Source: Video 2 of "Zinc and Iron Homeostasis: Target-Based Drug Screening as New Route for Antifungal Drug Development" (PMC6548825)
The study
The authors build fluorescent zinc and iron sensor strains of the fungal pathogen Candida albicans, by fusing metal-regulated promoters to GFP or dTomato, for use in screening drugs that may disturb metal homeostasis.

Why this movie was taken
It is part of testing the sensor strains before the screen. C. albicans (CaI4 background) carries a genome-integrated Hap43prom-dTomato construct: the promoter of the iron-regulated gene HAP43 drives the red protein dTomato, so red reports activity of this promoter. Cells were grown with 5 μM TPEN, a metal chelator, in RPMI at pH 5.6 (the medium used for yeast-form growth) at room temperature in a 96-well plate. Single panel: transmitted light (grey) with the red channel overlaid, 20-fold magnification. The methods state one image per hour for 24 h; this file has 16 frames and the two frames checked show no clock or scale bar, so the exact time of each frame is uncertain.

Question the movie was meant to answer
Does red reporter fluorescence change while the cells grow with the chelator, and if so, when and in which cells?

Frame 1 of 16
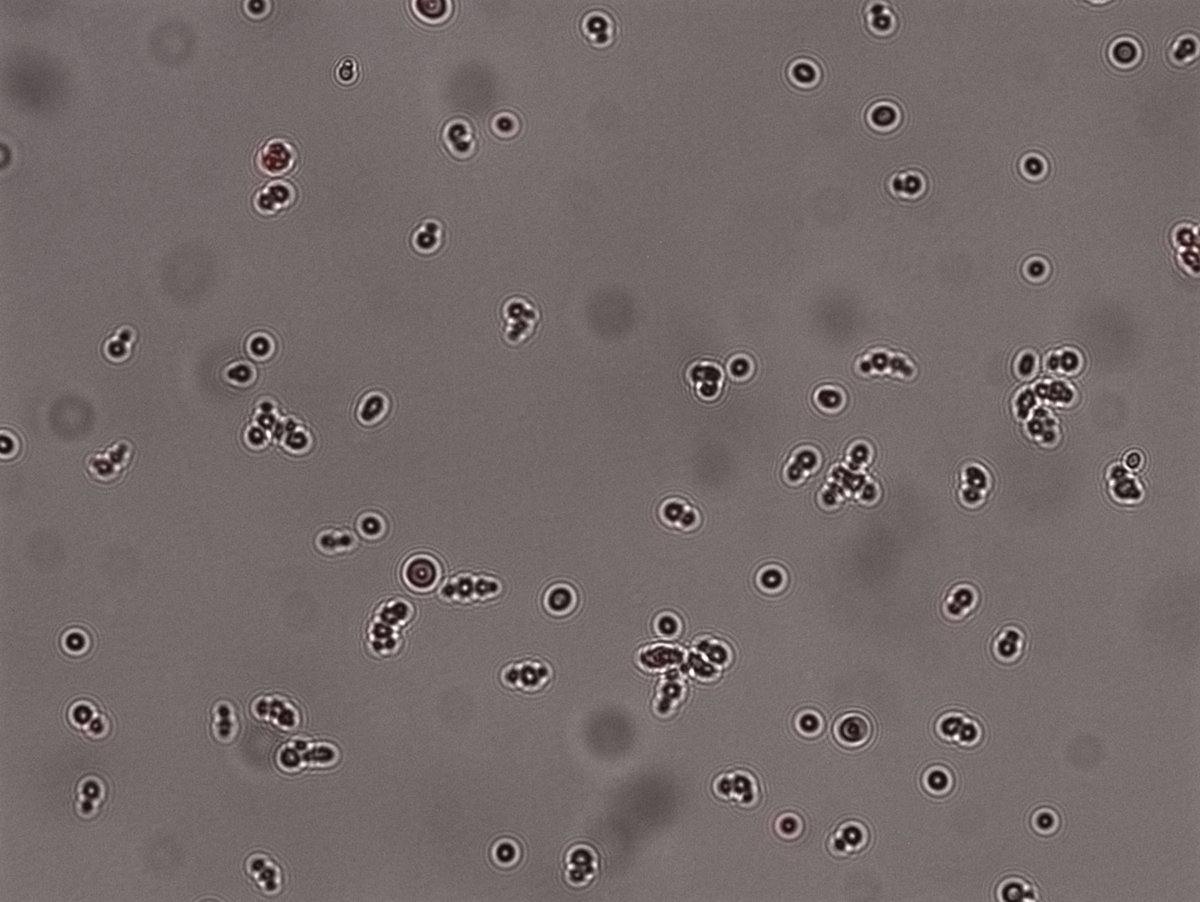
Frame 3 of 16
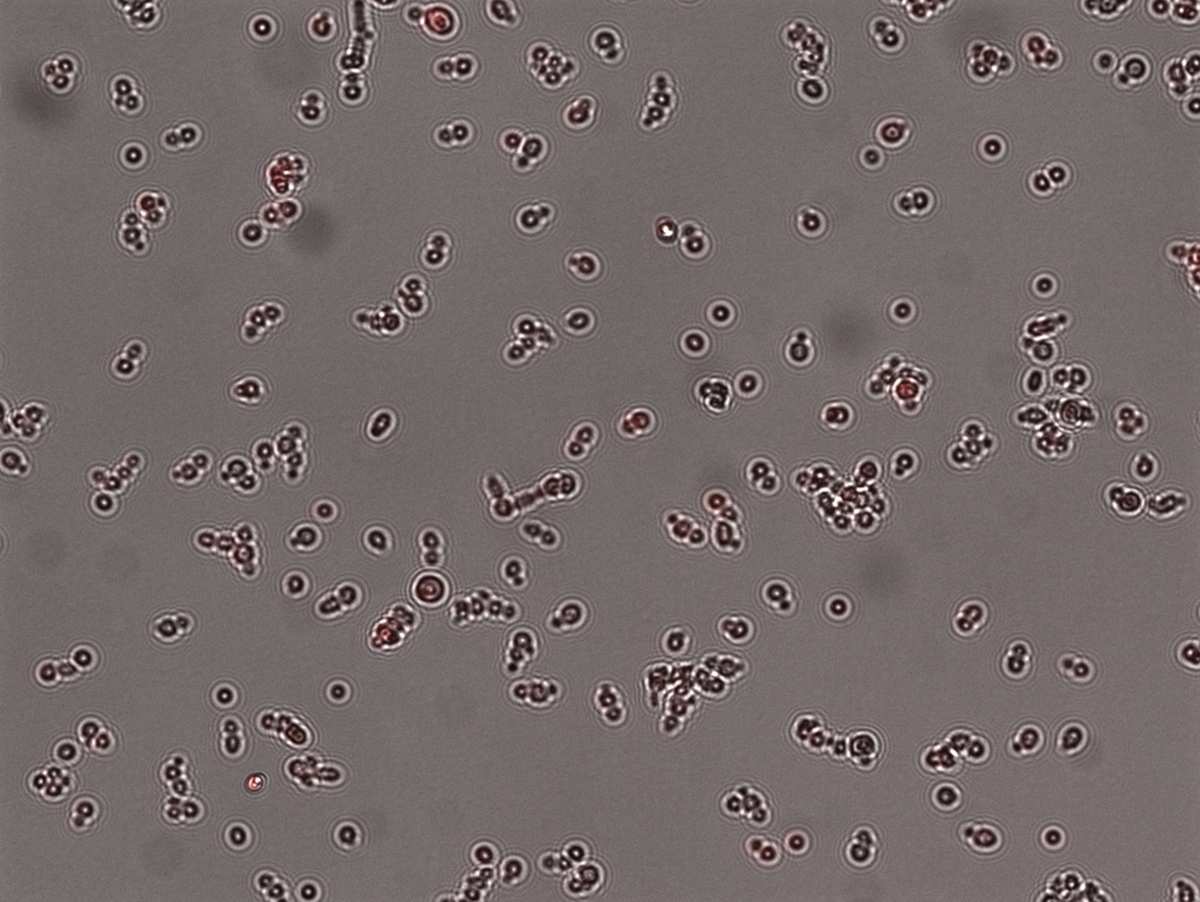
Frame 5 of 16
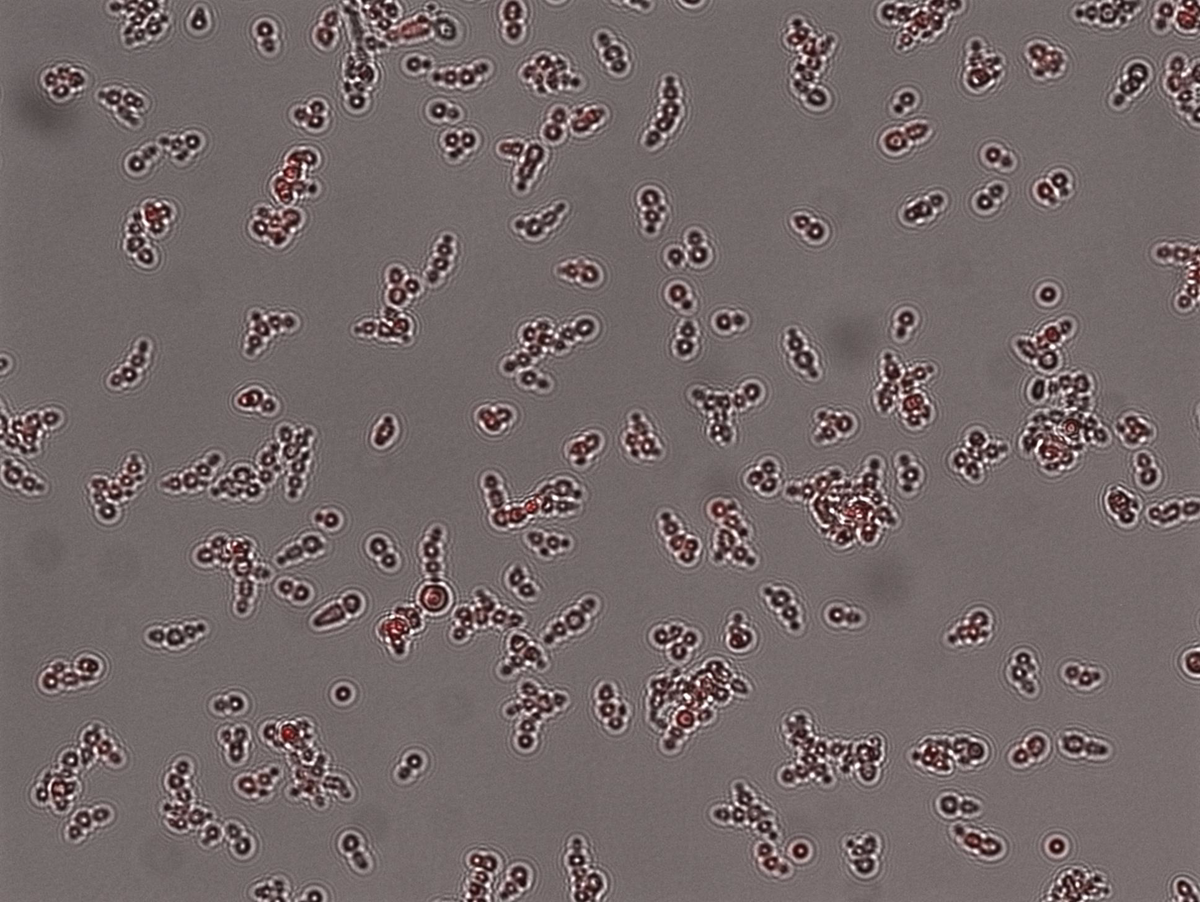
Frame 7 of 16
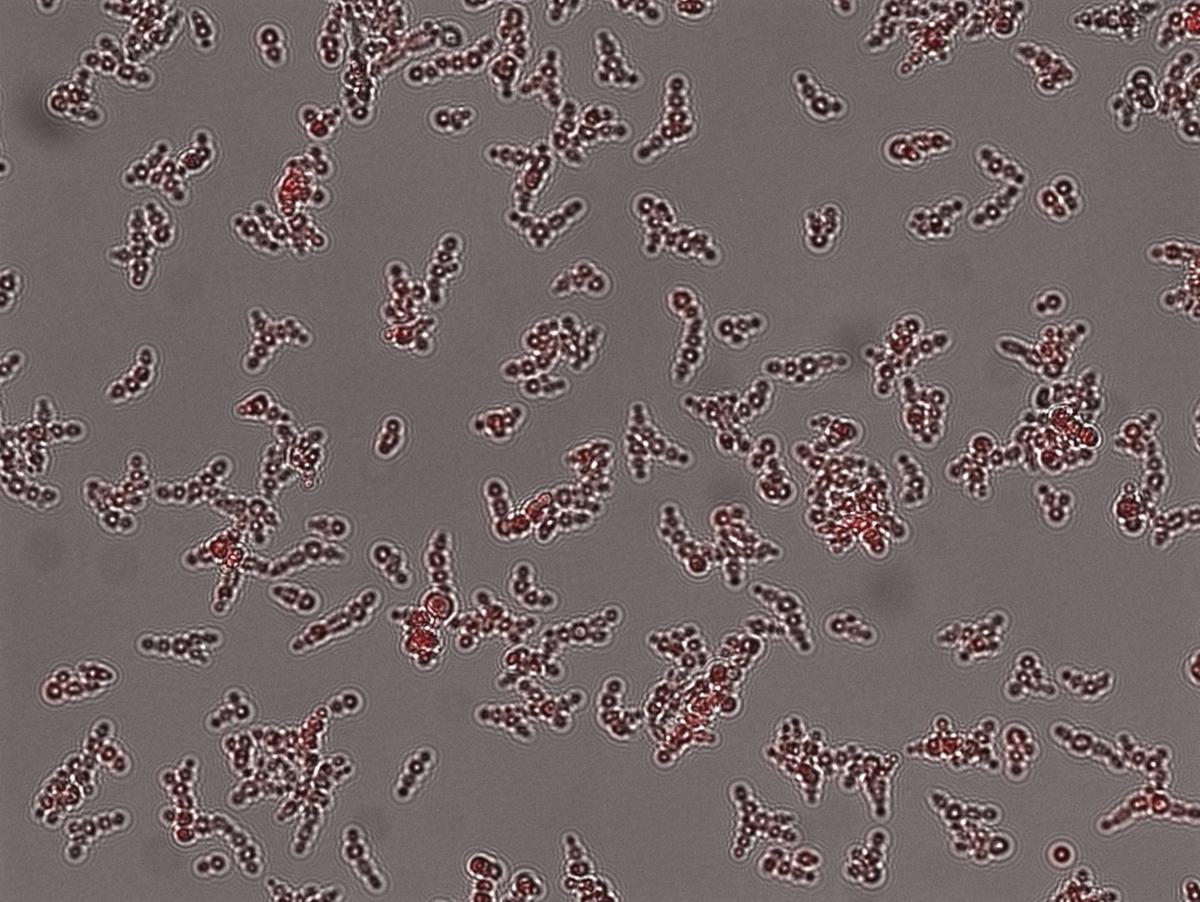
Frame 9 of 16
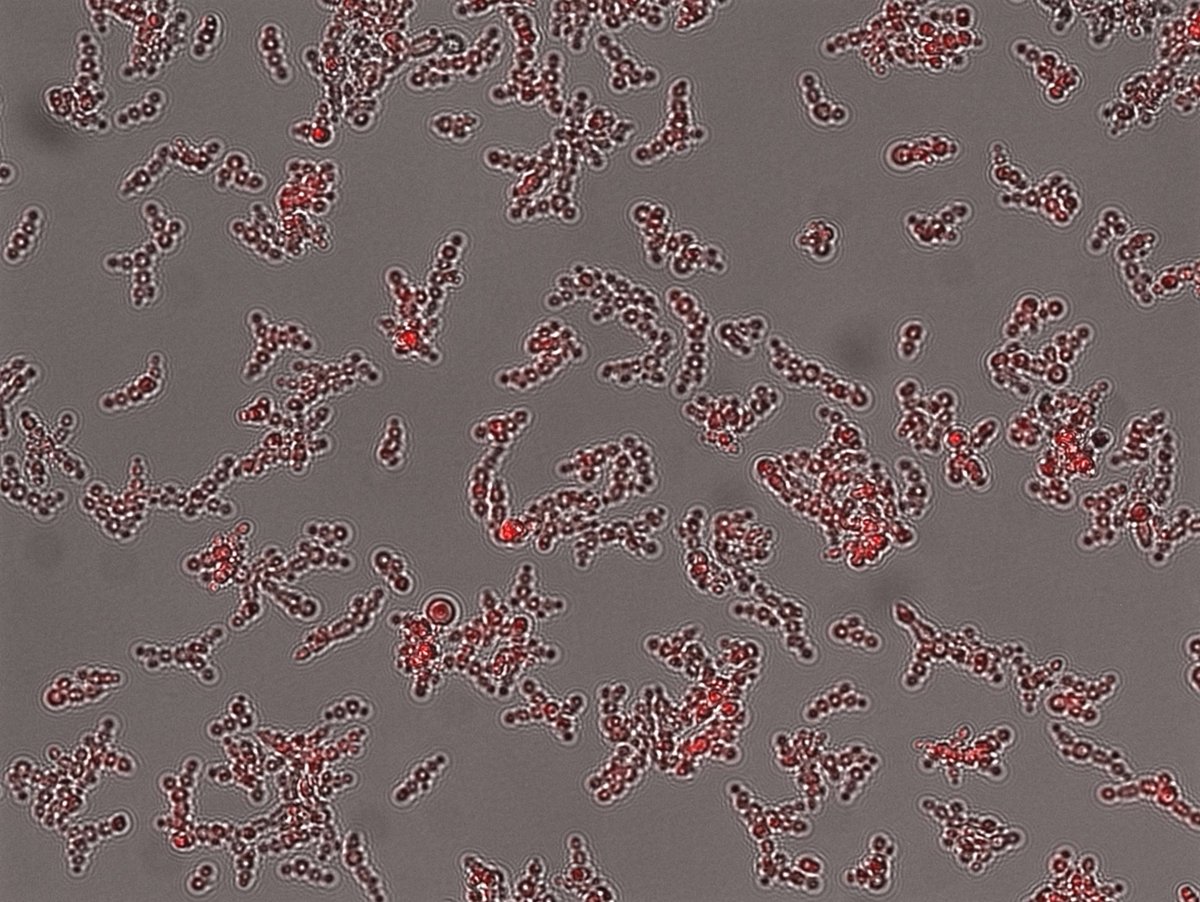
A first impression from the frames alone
HAP43 reporter shows a two-phase response: a shared early rise, then sustained accumulation only with TPEN. Seen: dTomato rises in a subset by frame 3-4, spreads to most lineages by about frame 9, and signal per cell area is about eightfold higher by frame 16 (measured in the notes). The untreated companion has the same early rise, then its signal per area falls to about a third of the peak. Inference: transfer into RPMI may briefly lower usable iron in all cells, and only unchelated cells recover. If so, the sensor is informative after the divergence and misleading before it, which matters for choosing a screening read-out time. Slower growth with TPEN adds to the effect but cannot by itself raise total reporter.

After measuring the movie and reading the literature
Iron reporter brightens early even without chelator
In one well each, yeast carrying a red iron-starvation reporter brightened at a similar rate up to about frame 4 with or without a metal-binding drug; afterwards drug-treated cells made ever more red, while untreated cells nearly stopped and growth diluted what they had.

The tests that would establish the cause cannot be run here: replicate wells, a constitutive second colour, iron or zinc add-back, and HAP43 mRNA. Everything below compares one TPEN well with one untreated well.

Iron-starved Candida albicans switches on HAP43, so this red reporter should brighten when a chelator removes metal. The first reader proposed that both wells brighten at first and only the TPEN well continues. The pixels agree. Red per cell area climbs from about 2 at frame 1 to 5.4 (TPEN) and 5.6 (untreated) at frame 4. Because new cells are landing, I tracked objects one to one. Total red rose in 48/51 TPEN and 27/28 untreated objects at step 2-3, and in 52/55 and 42/46 at step 3-4, with no detectable difference in rate (p=1.0 and 0.85). At step 4-5 they part: red per area rises in 43/48 TPEN but 13/30 untreated objects, then 34/36 against 7/23 at step 5-6. Three segmentation thresholds and the dimmest 80% of objects agree. After frame 6 tracking is too sparse, and whole-field totals show TPEN production rising to about 4.5 units per area while untreated production sinks to about 0.1.

Some measurements temper this. No detectable early difference is not proven equality. Median object red at frame 4 is slightly higher with TPEN, while strongly red area is larger untreated. Untreated objects do not stop at once: 28/30 and 23/23 still gained some red at 4-5 and 5-6.

One correction matters. The untreated fall to a third is right per counted cell, but nothing is lost. Total red still rises 1.9-fold from frame 4 to 11, while cell number rises 5.7-fold. Growth dilutes a stable protein, so slow growth alone can hold per-cell signal up. With TPEN it enlarges the difference but cannot cause it, since total red is 2.7 times higher by frame 10.

What drives the shared phase is untested. Brief iron shortage on entering metal-poor RPMI is possible, but untreated shut-off then needs explaining. Generic early expression or maturing carry-over fits as well: the zinc sensor with TPEN also rises early. Zinc loss rather than iron loss cannot be separated.

The source paper already says that a small untreated population is red at 6 h with marginal increase later, and that treated cells rise steadily. It does not quantify either movie; Figure 2 shows only 16 h, and Figure 1's fold-of-control scale would hide a shared rise. What is left as new is modest: the early untreated rise is broader than described, and the later fall is dilution. The authors' 12-14 h screen read-out at 37°C was not tested here.

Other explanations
1. Generic early expression, or carried-over dTomato still maturing, not iron-specific (about 0.5 for the shared phase). For: Zrt2-GFP with TPEN also rises, 1.31 to 4.96 per area over frames 1-4, and the paper mentions an early positive subset in untreated GFP strains. Against: that Zrt2 movie contains TPEN, so it is not a clean control; maturation alone should not persist to frame 6.

2. Early rise is focus, settling or autofluorescence (about 0.12). For: out-of-focus cells at frame 1, no early blank. Against: tracked objects still gain 41% and 39% of total red at step 2-3; the control plasmid looks dark at 16 h.

3. Slower growth with TPEN alone (under 0.05). For: 2.03 against 3.07 doublings from frame 2 to 10 widens the per-cell gap. Against: total red diverges too, 8.2M against 3.1M units at frame 10.

4. Oxygen or nutrient limits in the crowded untreated well (0.1 for onset, more for late frames). Against: production falls from about one-third coverage.

5. TPEN acts through zinc or general stress rather than iron (about 0.3, not separable). TPEN binds zinc strongly (established knowledge); no add-back was done.

6. A one-well difference unrelated to TPEN (about 0.15). For: no replicates. Against: the authors describe the same direction, and six tiles agree.

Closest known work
Nearest: PMC6548825 (opened, source). Same movies and the same qualitative pattern in words. Left as new: the measured early similarity, that 27/28 and 42/46 tracked untreated objects (not only a small population) gained red at steps 2-3 and 3-4, the split at step 4-5, and that the untreated fall is dilution. These are refinements.

PMC11537104 (opened in part): trace metals are conspicuously absent from RPMI, and Mn, Zn and Fe promote optimal C. albicans growth. Same medium; no HAP43 reporter.

PMC6630100 (opened in part): Sef1 induces HAP43 in low iron. Same regulation; no early transient in RPMI seen in the passages read.

PMC9176753 (opened in part): software for growth rate and fluorescence per cell from reporter time series. Same analytical issue; different organism.

PMC3486892 (opened; the search terms HAP43, RPMI and time course gave no match): no comparable result found.

PMC8217685, PMC5717023, PMC10259491 (abstracts only): iron control by or of Hap43; no matching time course seen.

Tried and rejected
Per-frame background: rejected, since TPEN background steps from 8.5 to 11 and untreated frame 12 has no background left. Whole-field early totals alone: rejected because cells are landing; replaced by object tracking. Early rise due only to a few bright founders: rejected, the dimmest 80% show it. Threshold artefact: rejected, 7, 9 and 13 agree. Loss or bleaching in the untreated well: rejected, total red never falls. Slow growth alone: rejected, totals diverge. Strict early equality: not established, only no detectable difference. Hours per frame: could not be fixed. Ten literature searches found no matching early time course.

